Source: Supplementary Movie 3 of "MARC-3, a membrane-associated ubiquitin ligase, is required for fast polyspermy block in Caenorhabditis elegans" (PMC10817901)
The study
The authors ask how a C. elegans egg limits the number of sperm that enter it. They film fertilization inside living adult hermaphrodites of different mutants. In the worm, oocytes move from the ovary into the spermatheca, where sperm are stored and fertilization occurs, and then into the uterus.

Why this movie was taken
It shows the gonad of an egg-3(tm1191) mutant. EGG-3 belongs to a protein complex needed to make the chitin layer of the eggshell. Magenta is HSP-6::mCherry made from a sperm-specific promoter; it marks sperm mitochondria. Grey is transmitted light (DIC). There is no green membrane marker here. The worm is immobilised with levamisole and kept at 20 °C; spinning-disc confocal. Single panel. The printed clock runs from 0.0 to 1425.0, presumably seconds; the stated interval is 1.5 s, but many frames appear repeated. The scale bar is probably 50 µm, as in the related figure. Structures are not labelled in the frames.

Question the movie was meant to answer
How many sperm enter the egg in this mutant, and when and where?

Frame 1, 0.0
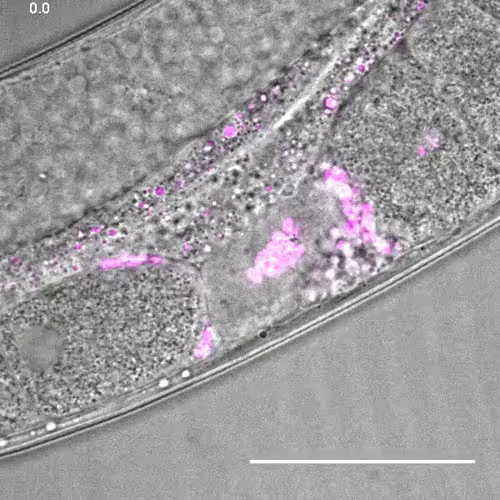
This is one arm of a hermaphrodite gonad, working as a one-way line: the oldest oocyte waits beside the spermatheca, is ovulated into it, meets sperm, and leaves for the uterus. In other work, a sperm-derived signal (MSP) triggers oocyte maturation and contraction of the surrounding sheath; the spermatheca's distal neck then opens. Normally one amoeboid sperm enters, and eggshell assembly follows. Without EGG-3, the complex that supports chitin synthesis is disrupted, so the experiment asks whether extra sperm get in, and at what stage.

Just now the system is between ovulations. The foremost oocyte still has a smooth, round, yolk-free nucleus at its end away from the spermatheca, so its nuclear envelope has probably not broken down. The spermatheca holds no egg; HSP-6::mCherry marks sperm massed in its lumen and toward the uterus. Other sperm lie at the oocyte's leading face and in a flattened streak along its flank, probably squeezed between oocyte and sheath, so contact precedes ovulation without evident entry. In the uterus, an earlier egg contains a small group of labelled spots, probably paternal mitochondria from one or more sperm; one optical plane cannot give the number. Scattered dots in the intestine are probably autofluorescent gut granules.

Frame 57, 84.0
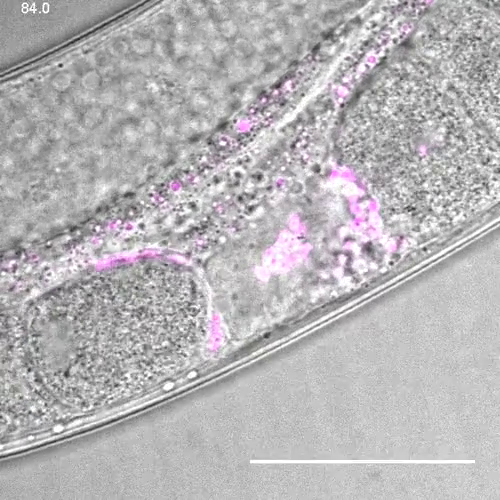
The foremost oocyte is probably starting to mature. Its nucleus loses its crisp outline and looks smaller and fainter, as expected when the nuclear envelope begins to break down. The oocyte also looks rounder, with a clearer rear border against its neighbour. In other work, maturation includes a cortical rearrangement that rounds the oocyte before ovulation. A slight focus shift could also blur the nucleus, so breakdown is not yet certain.

Ovulation has not begun: the spermatheca still holds no egg, and its central sperm mass keeps nearly the same shape. Sperm along the oocyte's flank remain flattened, but their labelled streak varies in extent and now reaches the shoulder nearest the spermatheca. They may be crawling beneath the sheath, or sheath movements may be bringing different sperm into the plane. No labelled mitochondria appear inside this oocyte. In the uterine egg, fewer paternal spots are visible, probably because some left the optical section rather than being lost.

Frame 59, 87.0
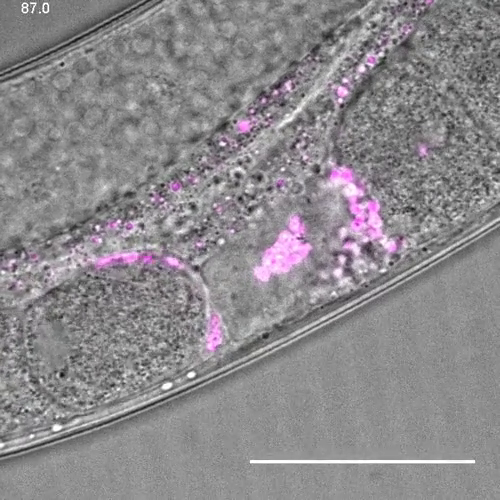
Over these three seconds the system stays poised before ovulation. The foremost oocyte remains in the proximal arm, the spermatheca holds no egg, and no labelled sperm mitochondria appear inside the oocyte. A pale, yolk-free patch still marks its nuclear region. Its edge is indistinct, so envelope breakdown remains possible but unproven; yolk granules have not yet mixed through the area. The rounded rear border against the neighbouring oocyte persists, as expected if the maturing cell is rounding up.

The flattened sperm along the flank and the cluster at the leading face shift only slightly with the oocyte's edge. Probably the sheath is flexing around them, though a small focus change would look similar. Sperm in the spermatheca and toward the uterus keep their arrangement, so no strong contraction is displacing them. The overall darkening is a transmitted-light change, not a tissue response.

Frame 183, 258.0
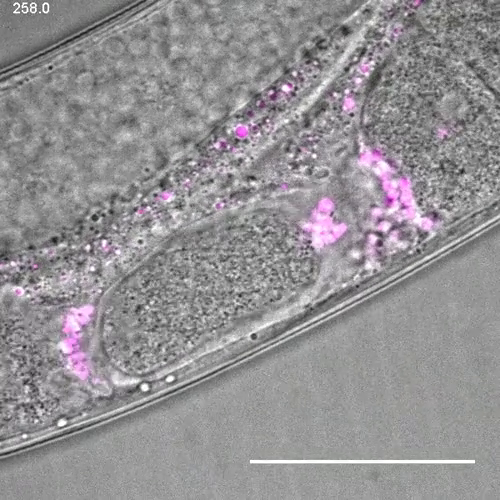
The oocyte has been ovulated and now fills the spermatheca. Until about 180 s it rounded up while the flattened sperm disappeared from its leading face and their flank streak slid rearward, as expected if the contracting sheath and opening distal neck were being drawn over it. Entry was then fast: the leading end was advancing by 210 s, met the stored sperm by 231 s, and the whole cell was inside by 258 s. The neck now appears pinched behind it. The pale nuclear patch is no longer visible, which strengthens the case for envelope breakdown.

At 231 s the authors' arrow marks a faint HSP-6::mCherry spot where the leading end meets the sperm mass, probably the first sperm fusing or entering. By 258 s the mass is shorter and pressed against that end, so this plane cannot separate entered sperm from attached ones. The sperm from the flank are left behind, probably outside the closed neck; their earlier contact produced no visible entry.

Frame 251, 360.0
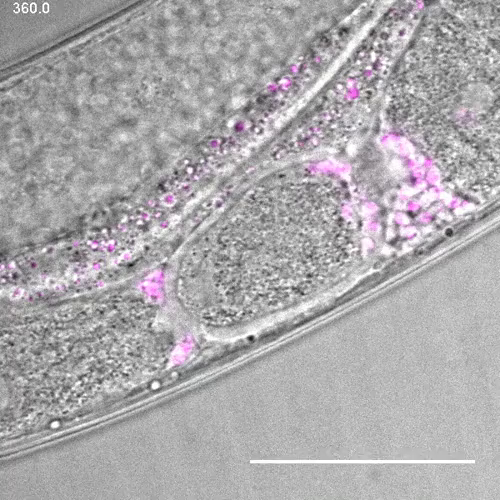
The newly ovulated egg stays in the spermatheca, which is probably contracting behind it while the valve to the uterus remains closed. The egg becomes shorter and rounder as its trailing end moves toward the uterus faster than its leading end advances. Behind it, the sperm left outside part early into two clusters flanking the neck, consistent with the neck closing between them.

The stored sperm change from a compact clump into a thin cap over the leading end and onto one shoulder. They are probably being squeezed between egg and wall, and crawling may help. From about 348 s one HSP-6::mCherry spot stays with the egg's outermost yolk granules while the sperm in the lumen draw away, leaving it about 6 µm from the nearest rounded one by 360 s. It is paler and more granular than those sperm, so it is probably the first sperm's mitochondria just inside the leading end, although a sperm pressed on the surface is not excluded. No second group separates in this way.

A pale, yolk-poor patch is now visible at the trailing end, probably the meiotic spindle region, since the oocyte nucleus lay at that end. In the uterine egg, a paternal spot persists, faintly, beside a smooth round body that is probably a pronucleus.

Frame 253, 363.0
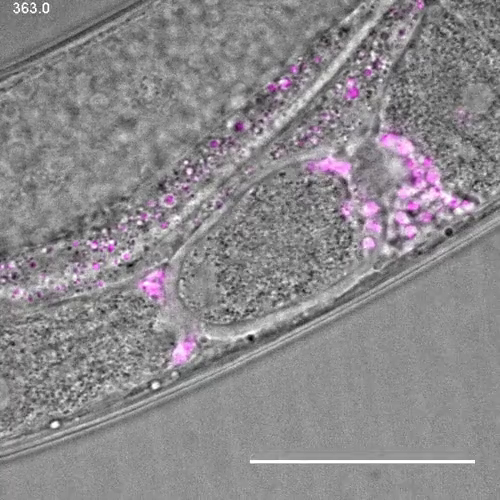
Over these three seconds the spermatheca keeps holding the new egg without passing it on. The egg's outline and the yolk-poor patch at its trailing end stay in place. The two sperm clusters behind the neck do not move either, so no strong contraction or backflow occurs in this interval.

At the leading end, the sperm are resolved a little more clearly as separate rounded bodies. Several are about 3 µm across, roughly the size of whole sperm, which suggests they lie in the lumen against the egg rather than being mitochondria released inside it. The single paler, granular HSP-6::mCherry spot contrasts with them: it lies among the egg's outermost yolk granules, about 6 µm from the nearest rounded sperm, and is the best candidate for the first sperm's mitochondria. It does not move deeper, and no further entry is shown. Other sperm lie on the uterine side of a smooth, yolk-free mass that is probably the closed spermatheca-uterine valve; they could meet the egg once it exits.

In the older uterine egg, the paternal label beside the probable pronucleus is fainter, more likely from focus than from mitochondrial loss this quickly.

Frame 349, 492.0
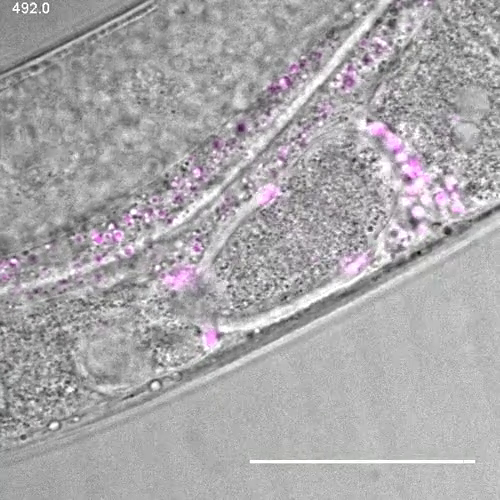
The spermatheca is driving the egg against the valve to the uterus, probably by contracting behind it. The trailing end and pinched neck advance, while the leading face broadens and presses the smooth valve mass into a thin, curved partition by about 435 s. That partition still separates the egg from the uterine sperm, so exit is not yet shown.

The egg carries its granular HSP-6::mCherry spot forward with the leading end. By 381–390 s the spot lies among yolk granules roughly 2–3 µm inside the margin and about 8 µm from the brightest lumen sperm, which strengthens its reading as the first sperm's mitochondria; it then dims and is gone by 396 s, probably leaving the plane.

Sperm trapped at the leading face are cleared toward its edges. One cluster slips steadily rearward along the flank; from 459 s another appears along the opposite flank, where the authors' arrow points at 469.5 s, probably marking a candidate second entry. These sperm were probably squeezed aside or crawled back. By 492 s their label overlaps the egg's margin, but this plane cannot distinguish entry from tight contact.

In the older uterine egg, two smooth bodies near the paternal spot are probably pronuclei. The next oocyte's intact nucleus comes into view behind the neck.

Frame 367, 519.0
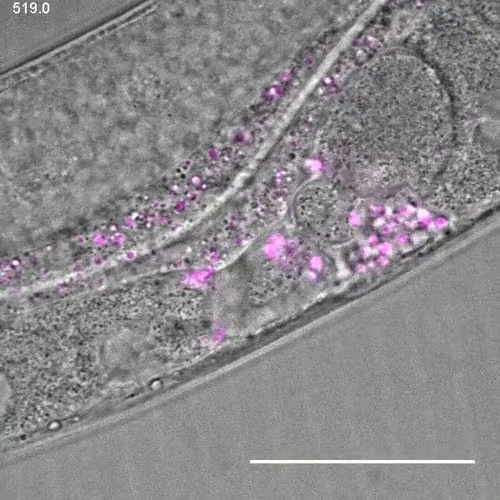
The valve has opened and the spermatheca is squeezing the egg into the uterus. A rounded front of yolk-rich cytoplasm emerges by 498 s and swells quickly until about 504 s, then more slowly to about 30 µm across, while the part left behind shrinks, so exit is well advanced but unfinished. The pale, blurred zone between them is probably the constricted waist in the valve, partly out of plane. In other work, chitin can already be detected on eggs still in the spermatheca (PMC5603424); whether any is made here cannot be seen.

The emerging egg carries a small granular HSP-6::mCherry group about 3–4 µm inside its front edge. It moves some 3 µm forward with the cytoplasm from 501 to 516 s and then fades, so it is probably paternal mitochondria near the leading end, perhaps those of the first sperm. A brighter spot rides against the trailing lobe and could be an entered or merely attached sperm.

The older egg's probable pronuclei are displaced by the newcomer. Uterine sperm are split into a cluster at one valve edge and a mass against the body wall, now able to touch fresh egg surface. The flank clusters converge behind the egg; the one near the earlier arrow resolves into two bright rounded sperm that stay in the spermatheca, so those cells had not entered.

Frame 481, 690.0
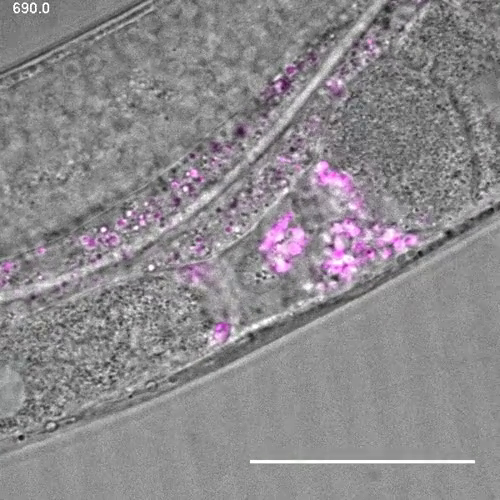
Most of the egg has completed its passage into the uterus, and the spermatheca closes and reorganises behind it. The last yolky lobe in the valve is gone by about 546 s. A small patch of yolk-like granules, however, stays where the egg's trailing part had been; it is faint at 540–575 s, then sharpens into a rounded granular body beside the retained sperm. It is probably a piece of egg cytoplasm pinched off during exit, though its link to the egg is blurred by focus. The spermathecal wall folds inward, gathering the retained sperm into one luminal cluster that becomes looser and longer by about 606 s. The reclosed valve probably accounts for the smooth tissue between this store and the uterine sperm.

On the uterine side, the sperm at the valve edge extend by 576–606 s into a thin band along the egg's trailing face, nearly joining the larger mass. Crawling probably contributes, helped by space left as the waist withdraws. In other work, the chitin layer helps exclude later sperm (PMC5603424); here, with its assembly impaired, sperm lie against the egg. Yet the band stays nearly fixed until 690 s, and no HSP-6::mCherry spot clearly moves into the cytoplasm, so late entry remains possible but unshown.

The egg's front flattens against the older egg. The next oocyte's nucleus fades, possibly from focus alone.

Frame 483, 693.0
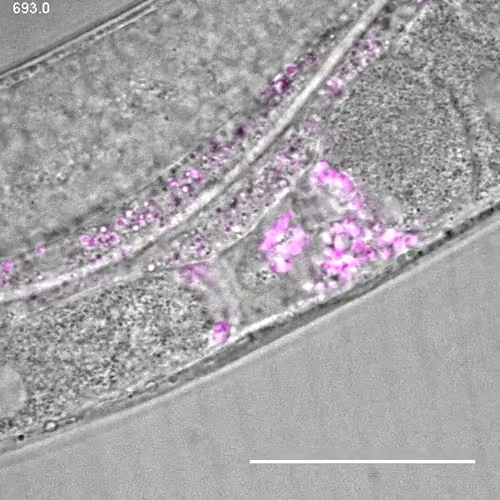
The new egg, the closed spermatheca and both sperm stores hold still over these three seconds. The retained sperm keep their loose cluster in the spermathecal lumen, and the uterine sperm keep their band and mass along the egg's trailing side, so neither contraction nor crawling moves them measurably. Slightly sharper outlines and a brighter background reflect focus and illumination.

Just inside the egg's apparent margin, near the body wall, a faint HSP-6::mCherry patch lies apart from the uterine sperm in both frames. It could be paternal mitochondria that have entered, but an out-of-focus sperm against the surface would look alike, and it does not move inward. The pale, yolk-poor zone at the trailing face may be cortical cytoplasm near the meiotic spindle, or valve tissue overlapping the egg.

Among the waiting oocytes, a smooth round nucleus remains distinct far from the spermatheca, though its owner is uncertain. Nothing yet indicates the next ovulation.

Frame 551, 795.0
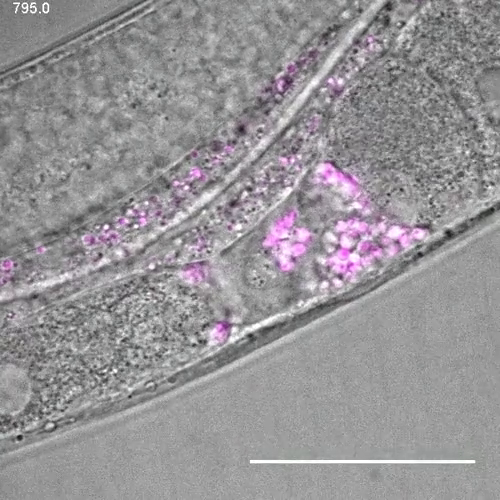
The new egg, now about nine minutes past ovulation, rests against the reclosed valve, probably still in meiosis I. The pale, yolk-poor zone at its trailing face persists and looks rounder at 795 s, which favours the meiotic spindle region at that end, though overlapping valve tissue is not excluded.

The uterine sperm press closely around this end. Their band hugs the egg's contour smoothly and stays almost fixed until about 786 s. From 789 s the uterine sperm and the store in the spermatheca move together, by about 1 µm toward the uterus at 795 s, so the gonad is probably flexing and the sperm are being carried rather than crawling. Many resolve as separate rounded bodies, so they are probably whole sperm still outside. The faint HSP-6::mCherry patch inside the egg's margin flickers without travelling inward and is hard to recognise at 795 s, which weakens it as a sign of entry; prolonged contact has still produced no demonstrated fusion in this plane.

The smooth nucleus far from the spermatheca remains intact, so its oocyte shows no maturation yet.

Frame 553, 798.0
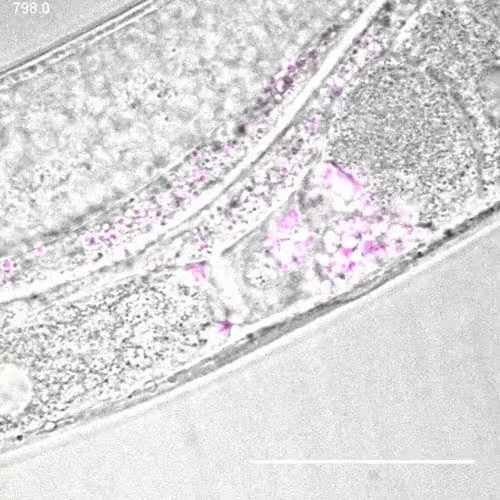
The new egg, the closed spermatheca and both sperm stores hold still over these three seconds, so no contraction, valve opening or sperm entry is shown. HSP-6::mCherry looks weaker in every sperm cluster at once because brighter transmitted light washes it out, so this is not mitochondrial loss.

The uterine sperm keep their places, and their refractile, rounded bodies remain packed beside the egg, which again fits whole sperm outside it. A thin dark line now runs along the egg's trailing face, with most of the sperm band on its uterine-lumen side. It is probably the egg's surface and supports attachment rather than entry, although it does not show whether any eggshell has formed. No distinct labelled spot lies deeper in the yolky cytoplasm, but faint paternal label could be hidden by the brightness.

The yolk-poor zone is too washed out to judge meiotic progress. Far from the spermatheca, the oocyte nucleus remains round and intact.

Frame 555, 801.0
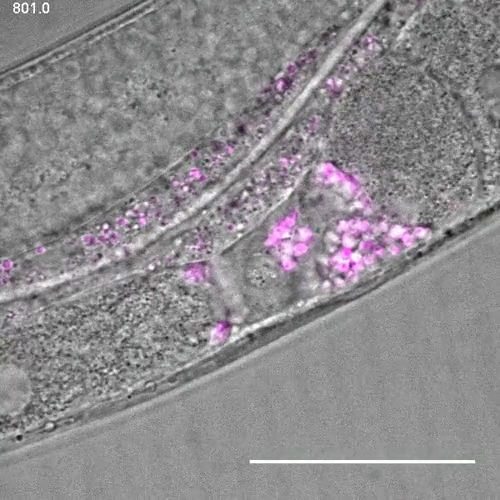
The new egg, the closed spermatheca and both sperm stores hold still over these three seconds. HSP-6::mCherry returns to full strength in all the sperm clusters together as the transmitted light dims, confirming that the sperm had not lost mitochondria.

The uterine sperm keep the same band and packed mass, and most of the band's label still lies on the lumen side of the dark line at the egg's trailing face. This again favours sperm attached outside over sperm entering.

Inside the egg near the body wall, a very faint labelled patch is visible again, so its apparent loss by 795 s was not lasting. It could be paternal mitochondria near the focal plane, but it is too weak to count as an entry. The yolk-poor zone at the trailing face is readable again and unchanged, with no visible sign of meiotic progress. The distant oocyte nucleus stays round, and no new ovulation has begun.

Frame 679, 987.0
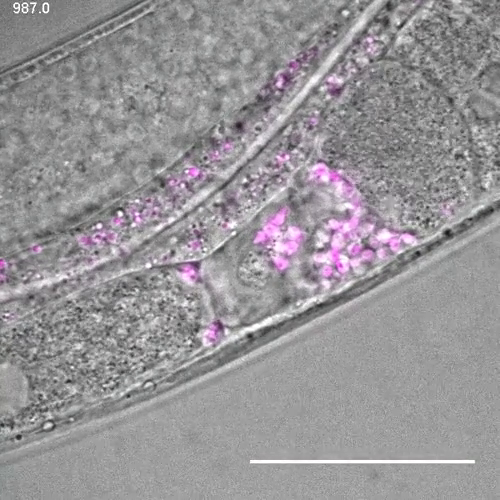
The new egg now shows its clearest sign of internal paternal material. By 864 s a compact HSP-6::mCherry group, about 4 µm across, appears among the yolk granules roughly 9 µm from the nearest uterine sperm. It holds its position at 894 s, then largely fades by 924 s. Mitochondria from an entered sperm probably moved through the focal plane, perhaps carried by cytoplasmic streaming; a sperm on the egg's upper or lower surface is less likely but possible. No path from the surface is seen, so the time of entry is unknown.

A second, fainter group near the body wall is present at the same time. From about 915 to 942 s both are visible together, and they draw apart from about 5 to 9 µm while the sperm outside hold still; only the one near the body wall is recognisable at 987 s. Two separately moving groups hint at two entries, although one sperm's contents could have split. Both lie toward the trailing half, whereas the first sperm probably met the leading end, so at least one has drifted or entered elsewhere.

Outside, the sperm band extends until it joins the larger mass, probably by crawling. The spermatheca stays closed, and the waiting oocyte keeps its round nucleus.

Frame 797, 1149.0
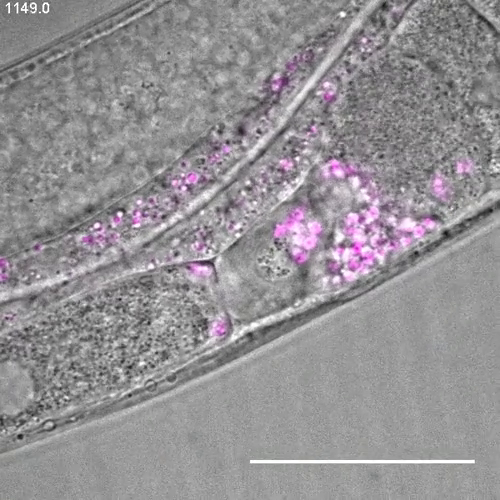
The new egg now most likely contains paternal mitochondria from two sperm. The faint HSP-6::mCherry patch near the body wall sharpens by 1044 s and moves deeper into the egg. A second group appears from about 1071–1080 s nearer the sperm band. The two close from about 13 µm apart at 1080 s to 7 µm at 1149 s, lying among the yolk granules and clear of the packed uterine sperm. The authors point an arrow at each group at 1114.5 s, evidently counting two sperm. Each looks like a loose cluster of small, dim spots rather than a bright, rounded sperm, which favours mitochondria inside the egg.

In other work, one sperm's mitochondria stay in a single cloud that moves as a unit during meiosis (PMC11288632), so two groups suggest two entries, although one group could have split. Their late appearance does not date entry, since streaming or refocusing could have brought them into view.

The gonad also moves. The closed spermatheca and the uterine sperm lurch together toward the uterus, about 2.5 µm at 1044 s and nearly 6 µm by 1116 s, then settle partly back, while the body wall shifts only about 1 µm. This probably carries the egg too and may help bring the groups into the plane, but they also change spacing, which whole-egg movement cannot explain. The waiting oocyte keeps its round nucleus.

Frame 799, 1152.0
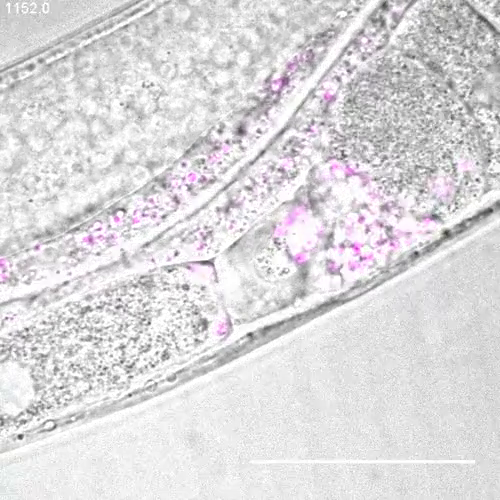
The new egg keeps its two separate groups of probable paternal mitochondria, with no visible sperm entry, contraction or valve opening over these three seconds. Both HSP-6::mCherry groups stay about 7 µm apart among the yolk granules, so neither streaming nor transport moves them measurably, and the two do not merge.

Brighter transmitted light washes out the label everywhere, so the paler signal is not mitochondrial loss. Even so, the sperm packed outside stand out as bright, refractile bodies, whereas the two groups remain diffuse and finely granular. That modestly favours mitochondria in the cytoplasm over whole sperm lying on the surface. Two entries remain the likelier reading, but one sperm's mitochondria could still have split, and the time and place of any second entry remain unknown.

The spermatheca stays closed around its retained sperm, and the waiting oocyte's round nucleus shows no sign of maturation.

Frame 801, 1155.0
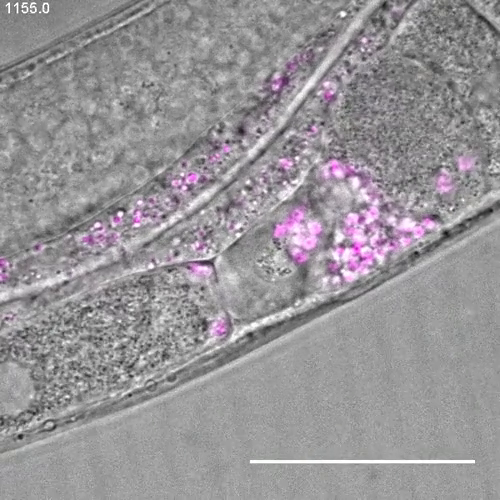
The new egg still holds its two groups of probable paternal mitochondria, and nothing enters or moves measurably over these three seconds. HSP-6::mCherry regains strength in the egg and all the sperm stores together as the transmitted light dims, so the paler signal at 1152 s was not mitochondrial loss.

Both groups are now easier to read, still about 7 µm apart, with the nearer one roughly 9 µm from the closest packed sperm. That nearer group resolves into several small spots, while the other is a hazier patch, probably slightly out of focus. Neither shows the bright refractile body of the sperm outside, which again favours mitochondria spread in cytoplasm. Two entries remain likely, but a single split group is not excluded.

The spermatheca stays closed around its retained sperm. Beyond its distal neck, two sperm clusters rest against the next oocyte, whose nucleus remains round, so contact there still precedes any visible maturation.

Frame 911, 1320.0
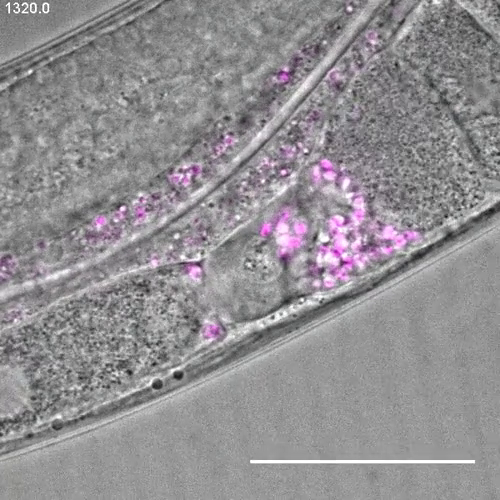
The new egg's probable paternal mitochondria leave view one group at a time, probably as cytoplasmic streaming and a drifting focal plane carry them out of the section. By 1182 s the group farther from the packed sperm is almost gone, while the nearer one has shifted about 3 µm deeper into the egg. Only one clear HSP-6::mCherry patch remains at 1209 s; it shrinks by 1239 s and is lost by 1260 s. The groups were still about 8 µm apart as the first faded, so no merger is shown. A weak spot then appears on the egg's intestinal side from about 1305 s and moves a few micrometres toward the trailing end by 1320 s, so paternal material is probably still circulating. Wholesale mitochondrial breakdown is unlikely so soon; in other work, paternal mitochondria are removed in the embryo, after meiosis (PMC11288632).

The sperm outside stay bright and now resolve into a single file of rounded bodies along the egg's trailing face. None crosses it, so two entries remain likely, from the earlier groups alone. Spermatheca and uterine sperm drift together about 3 µm back toward the ovary while the body wall stays still, so the gonad is probably relaxing within the body and the sperm are being carried rather than crawling. The waiting oocyte's nucleus stays round.

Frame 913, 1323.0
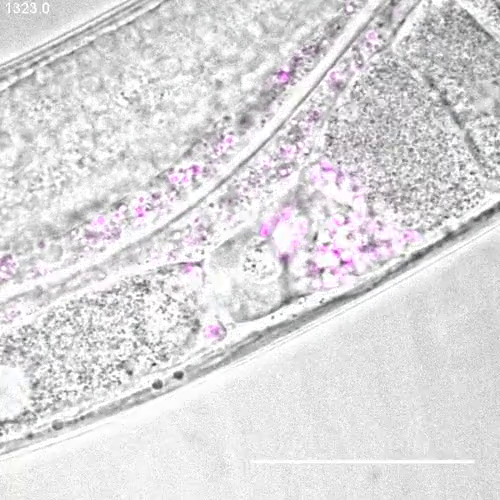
The new egg, the closed spermatheca and the sperm stores hold still over these three seconds, with no entry, contraction or valve opening. HSP-6::mCherry pales in every cluster at once because brighter transmitted light washes it out, so the sperm have not lost mitochondria. Their file and packed mass stay outside the yolk granules at the egg's trailing face.

The egg probably still holds paternal material in this plane. The faint labelled spot on its intestinal side lies at 1320 s roughly 12 µm from the nearest sperm in the file, and at 1323 s a small, paler, yolk-poor patch about 4 µm across occupies nearly the same place. In other work, the cloud of paternal mitochondria keeps yolk granules out of its volume during meiosis (PMC11288632), so the two signs fit each other. Uneven yolk could look similar, and the spot may be one of the earlier groups, so it adds no entry to the count.

The waiting oocyte's pale nucleus remains in place, with no sign of maturation.

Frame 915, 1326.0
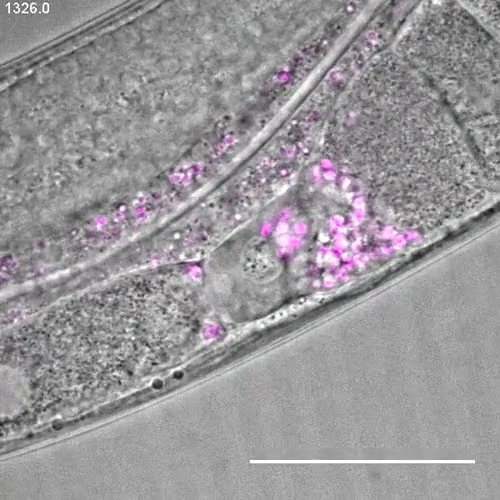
The new egg still carries probable paternal mitochondria in this plane, about 18 minutes after ovulation and probably still in meiosis. As the transmitted light dims, the spot on its intestinal side becomes distinct, an HSP-6::mCherry patch about 3 µm across, roughly 5 µm inside the egg's edge and 11–13 µm from the nearest sperm in the file. It is much dimmer than those sperm and has no bright refractile body, which favours mitochondria in the cytoplasm. It has slid about 5 µm toward the trailing end since 1305 s while neighbouring gut granules stay put, so gut autofluorescence is unlikely and cytoplasmic streaming is the probable cause. It lies where the yolk-poor patch was at 1323 s, again as expected for a mitochondrial cloud.

The spot may be one of the two earlier groups, carried here by streaming or back into focus, so the likely count stays at two. The sperm outside regain their label without moving or crossing the egg's trailing face, and the waiting oocyte's nucleus is unchanged.

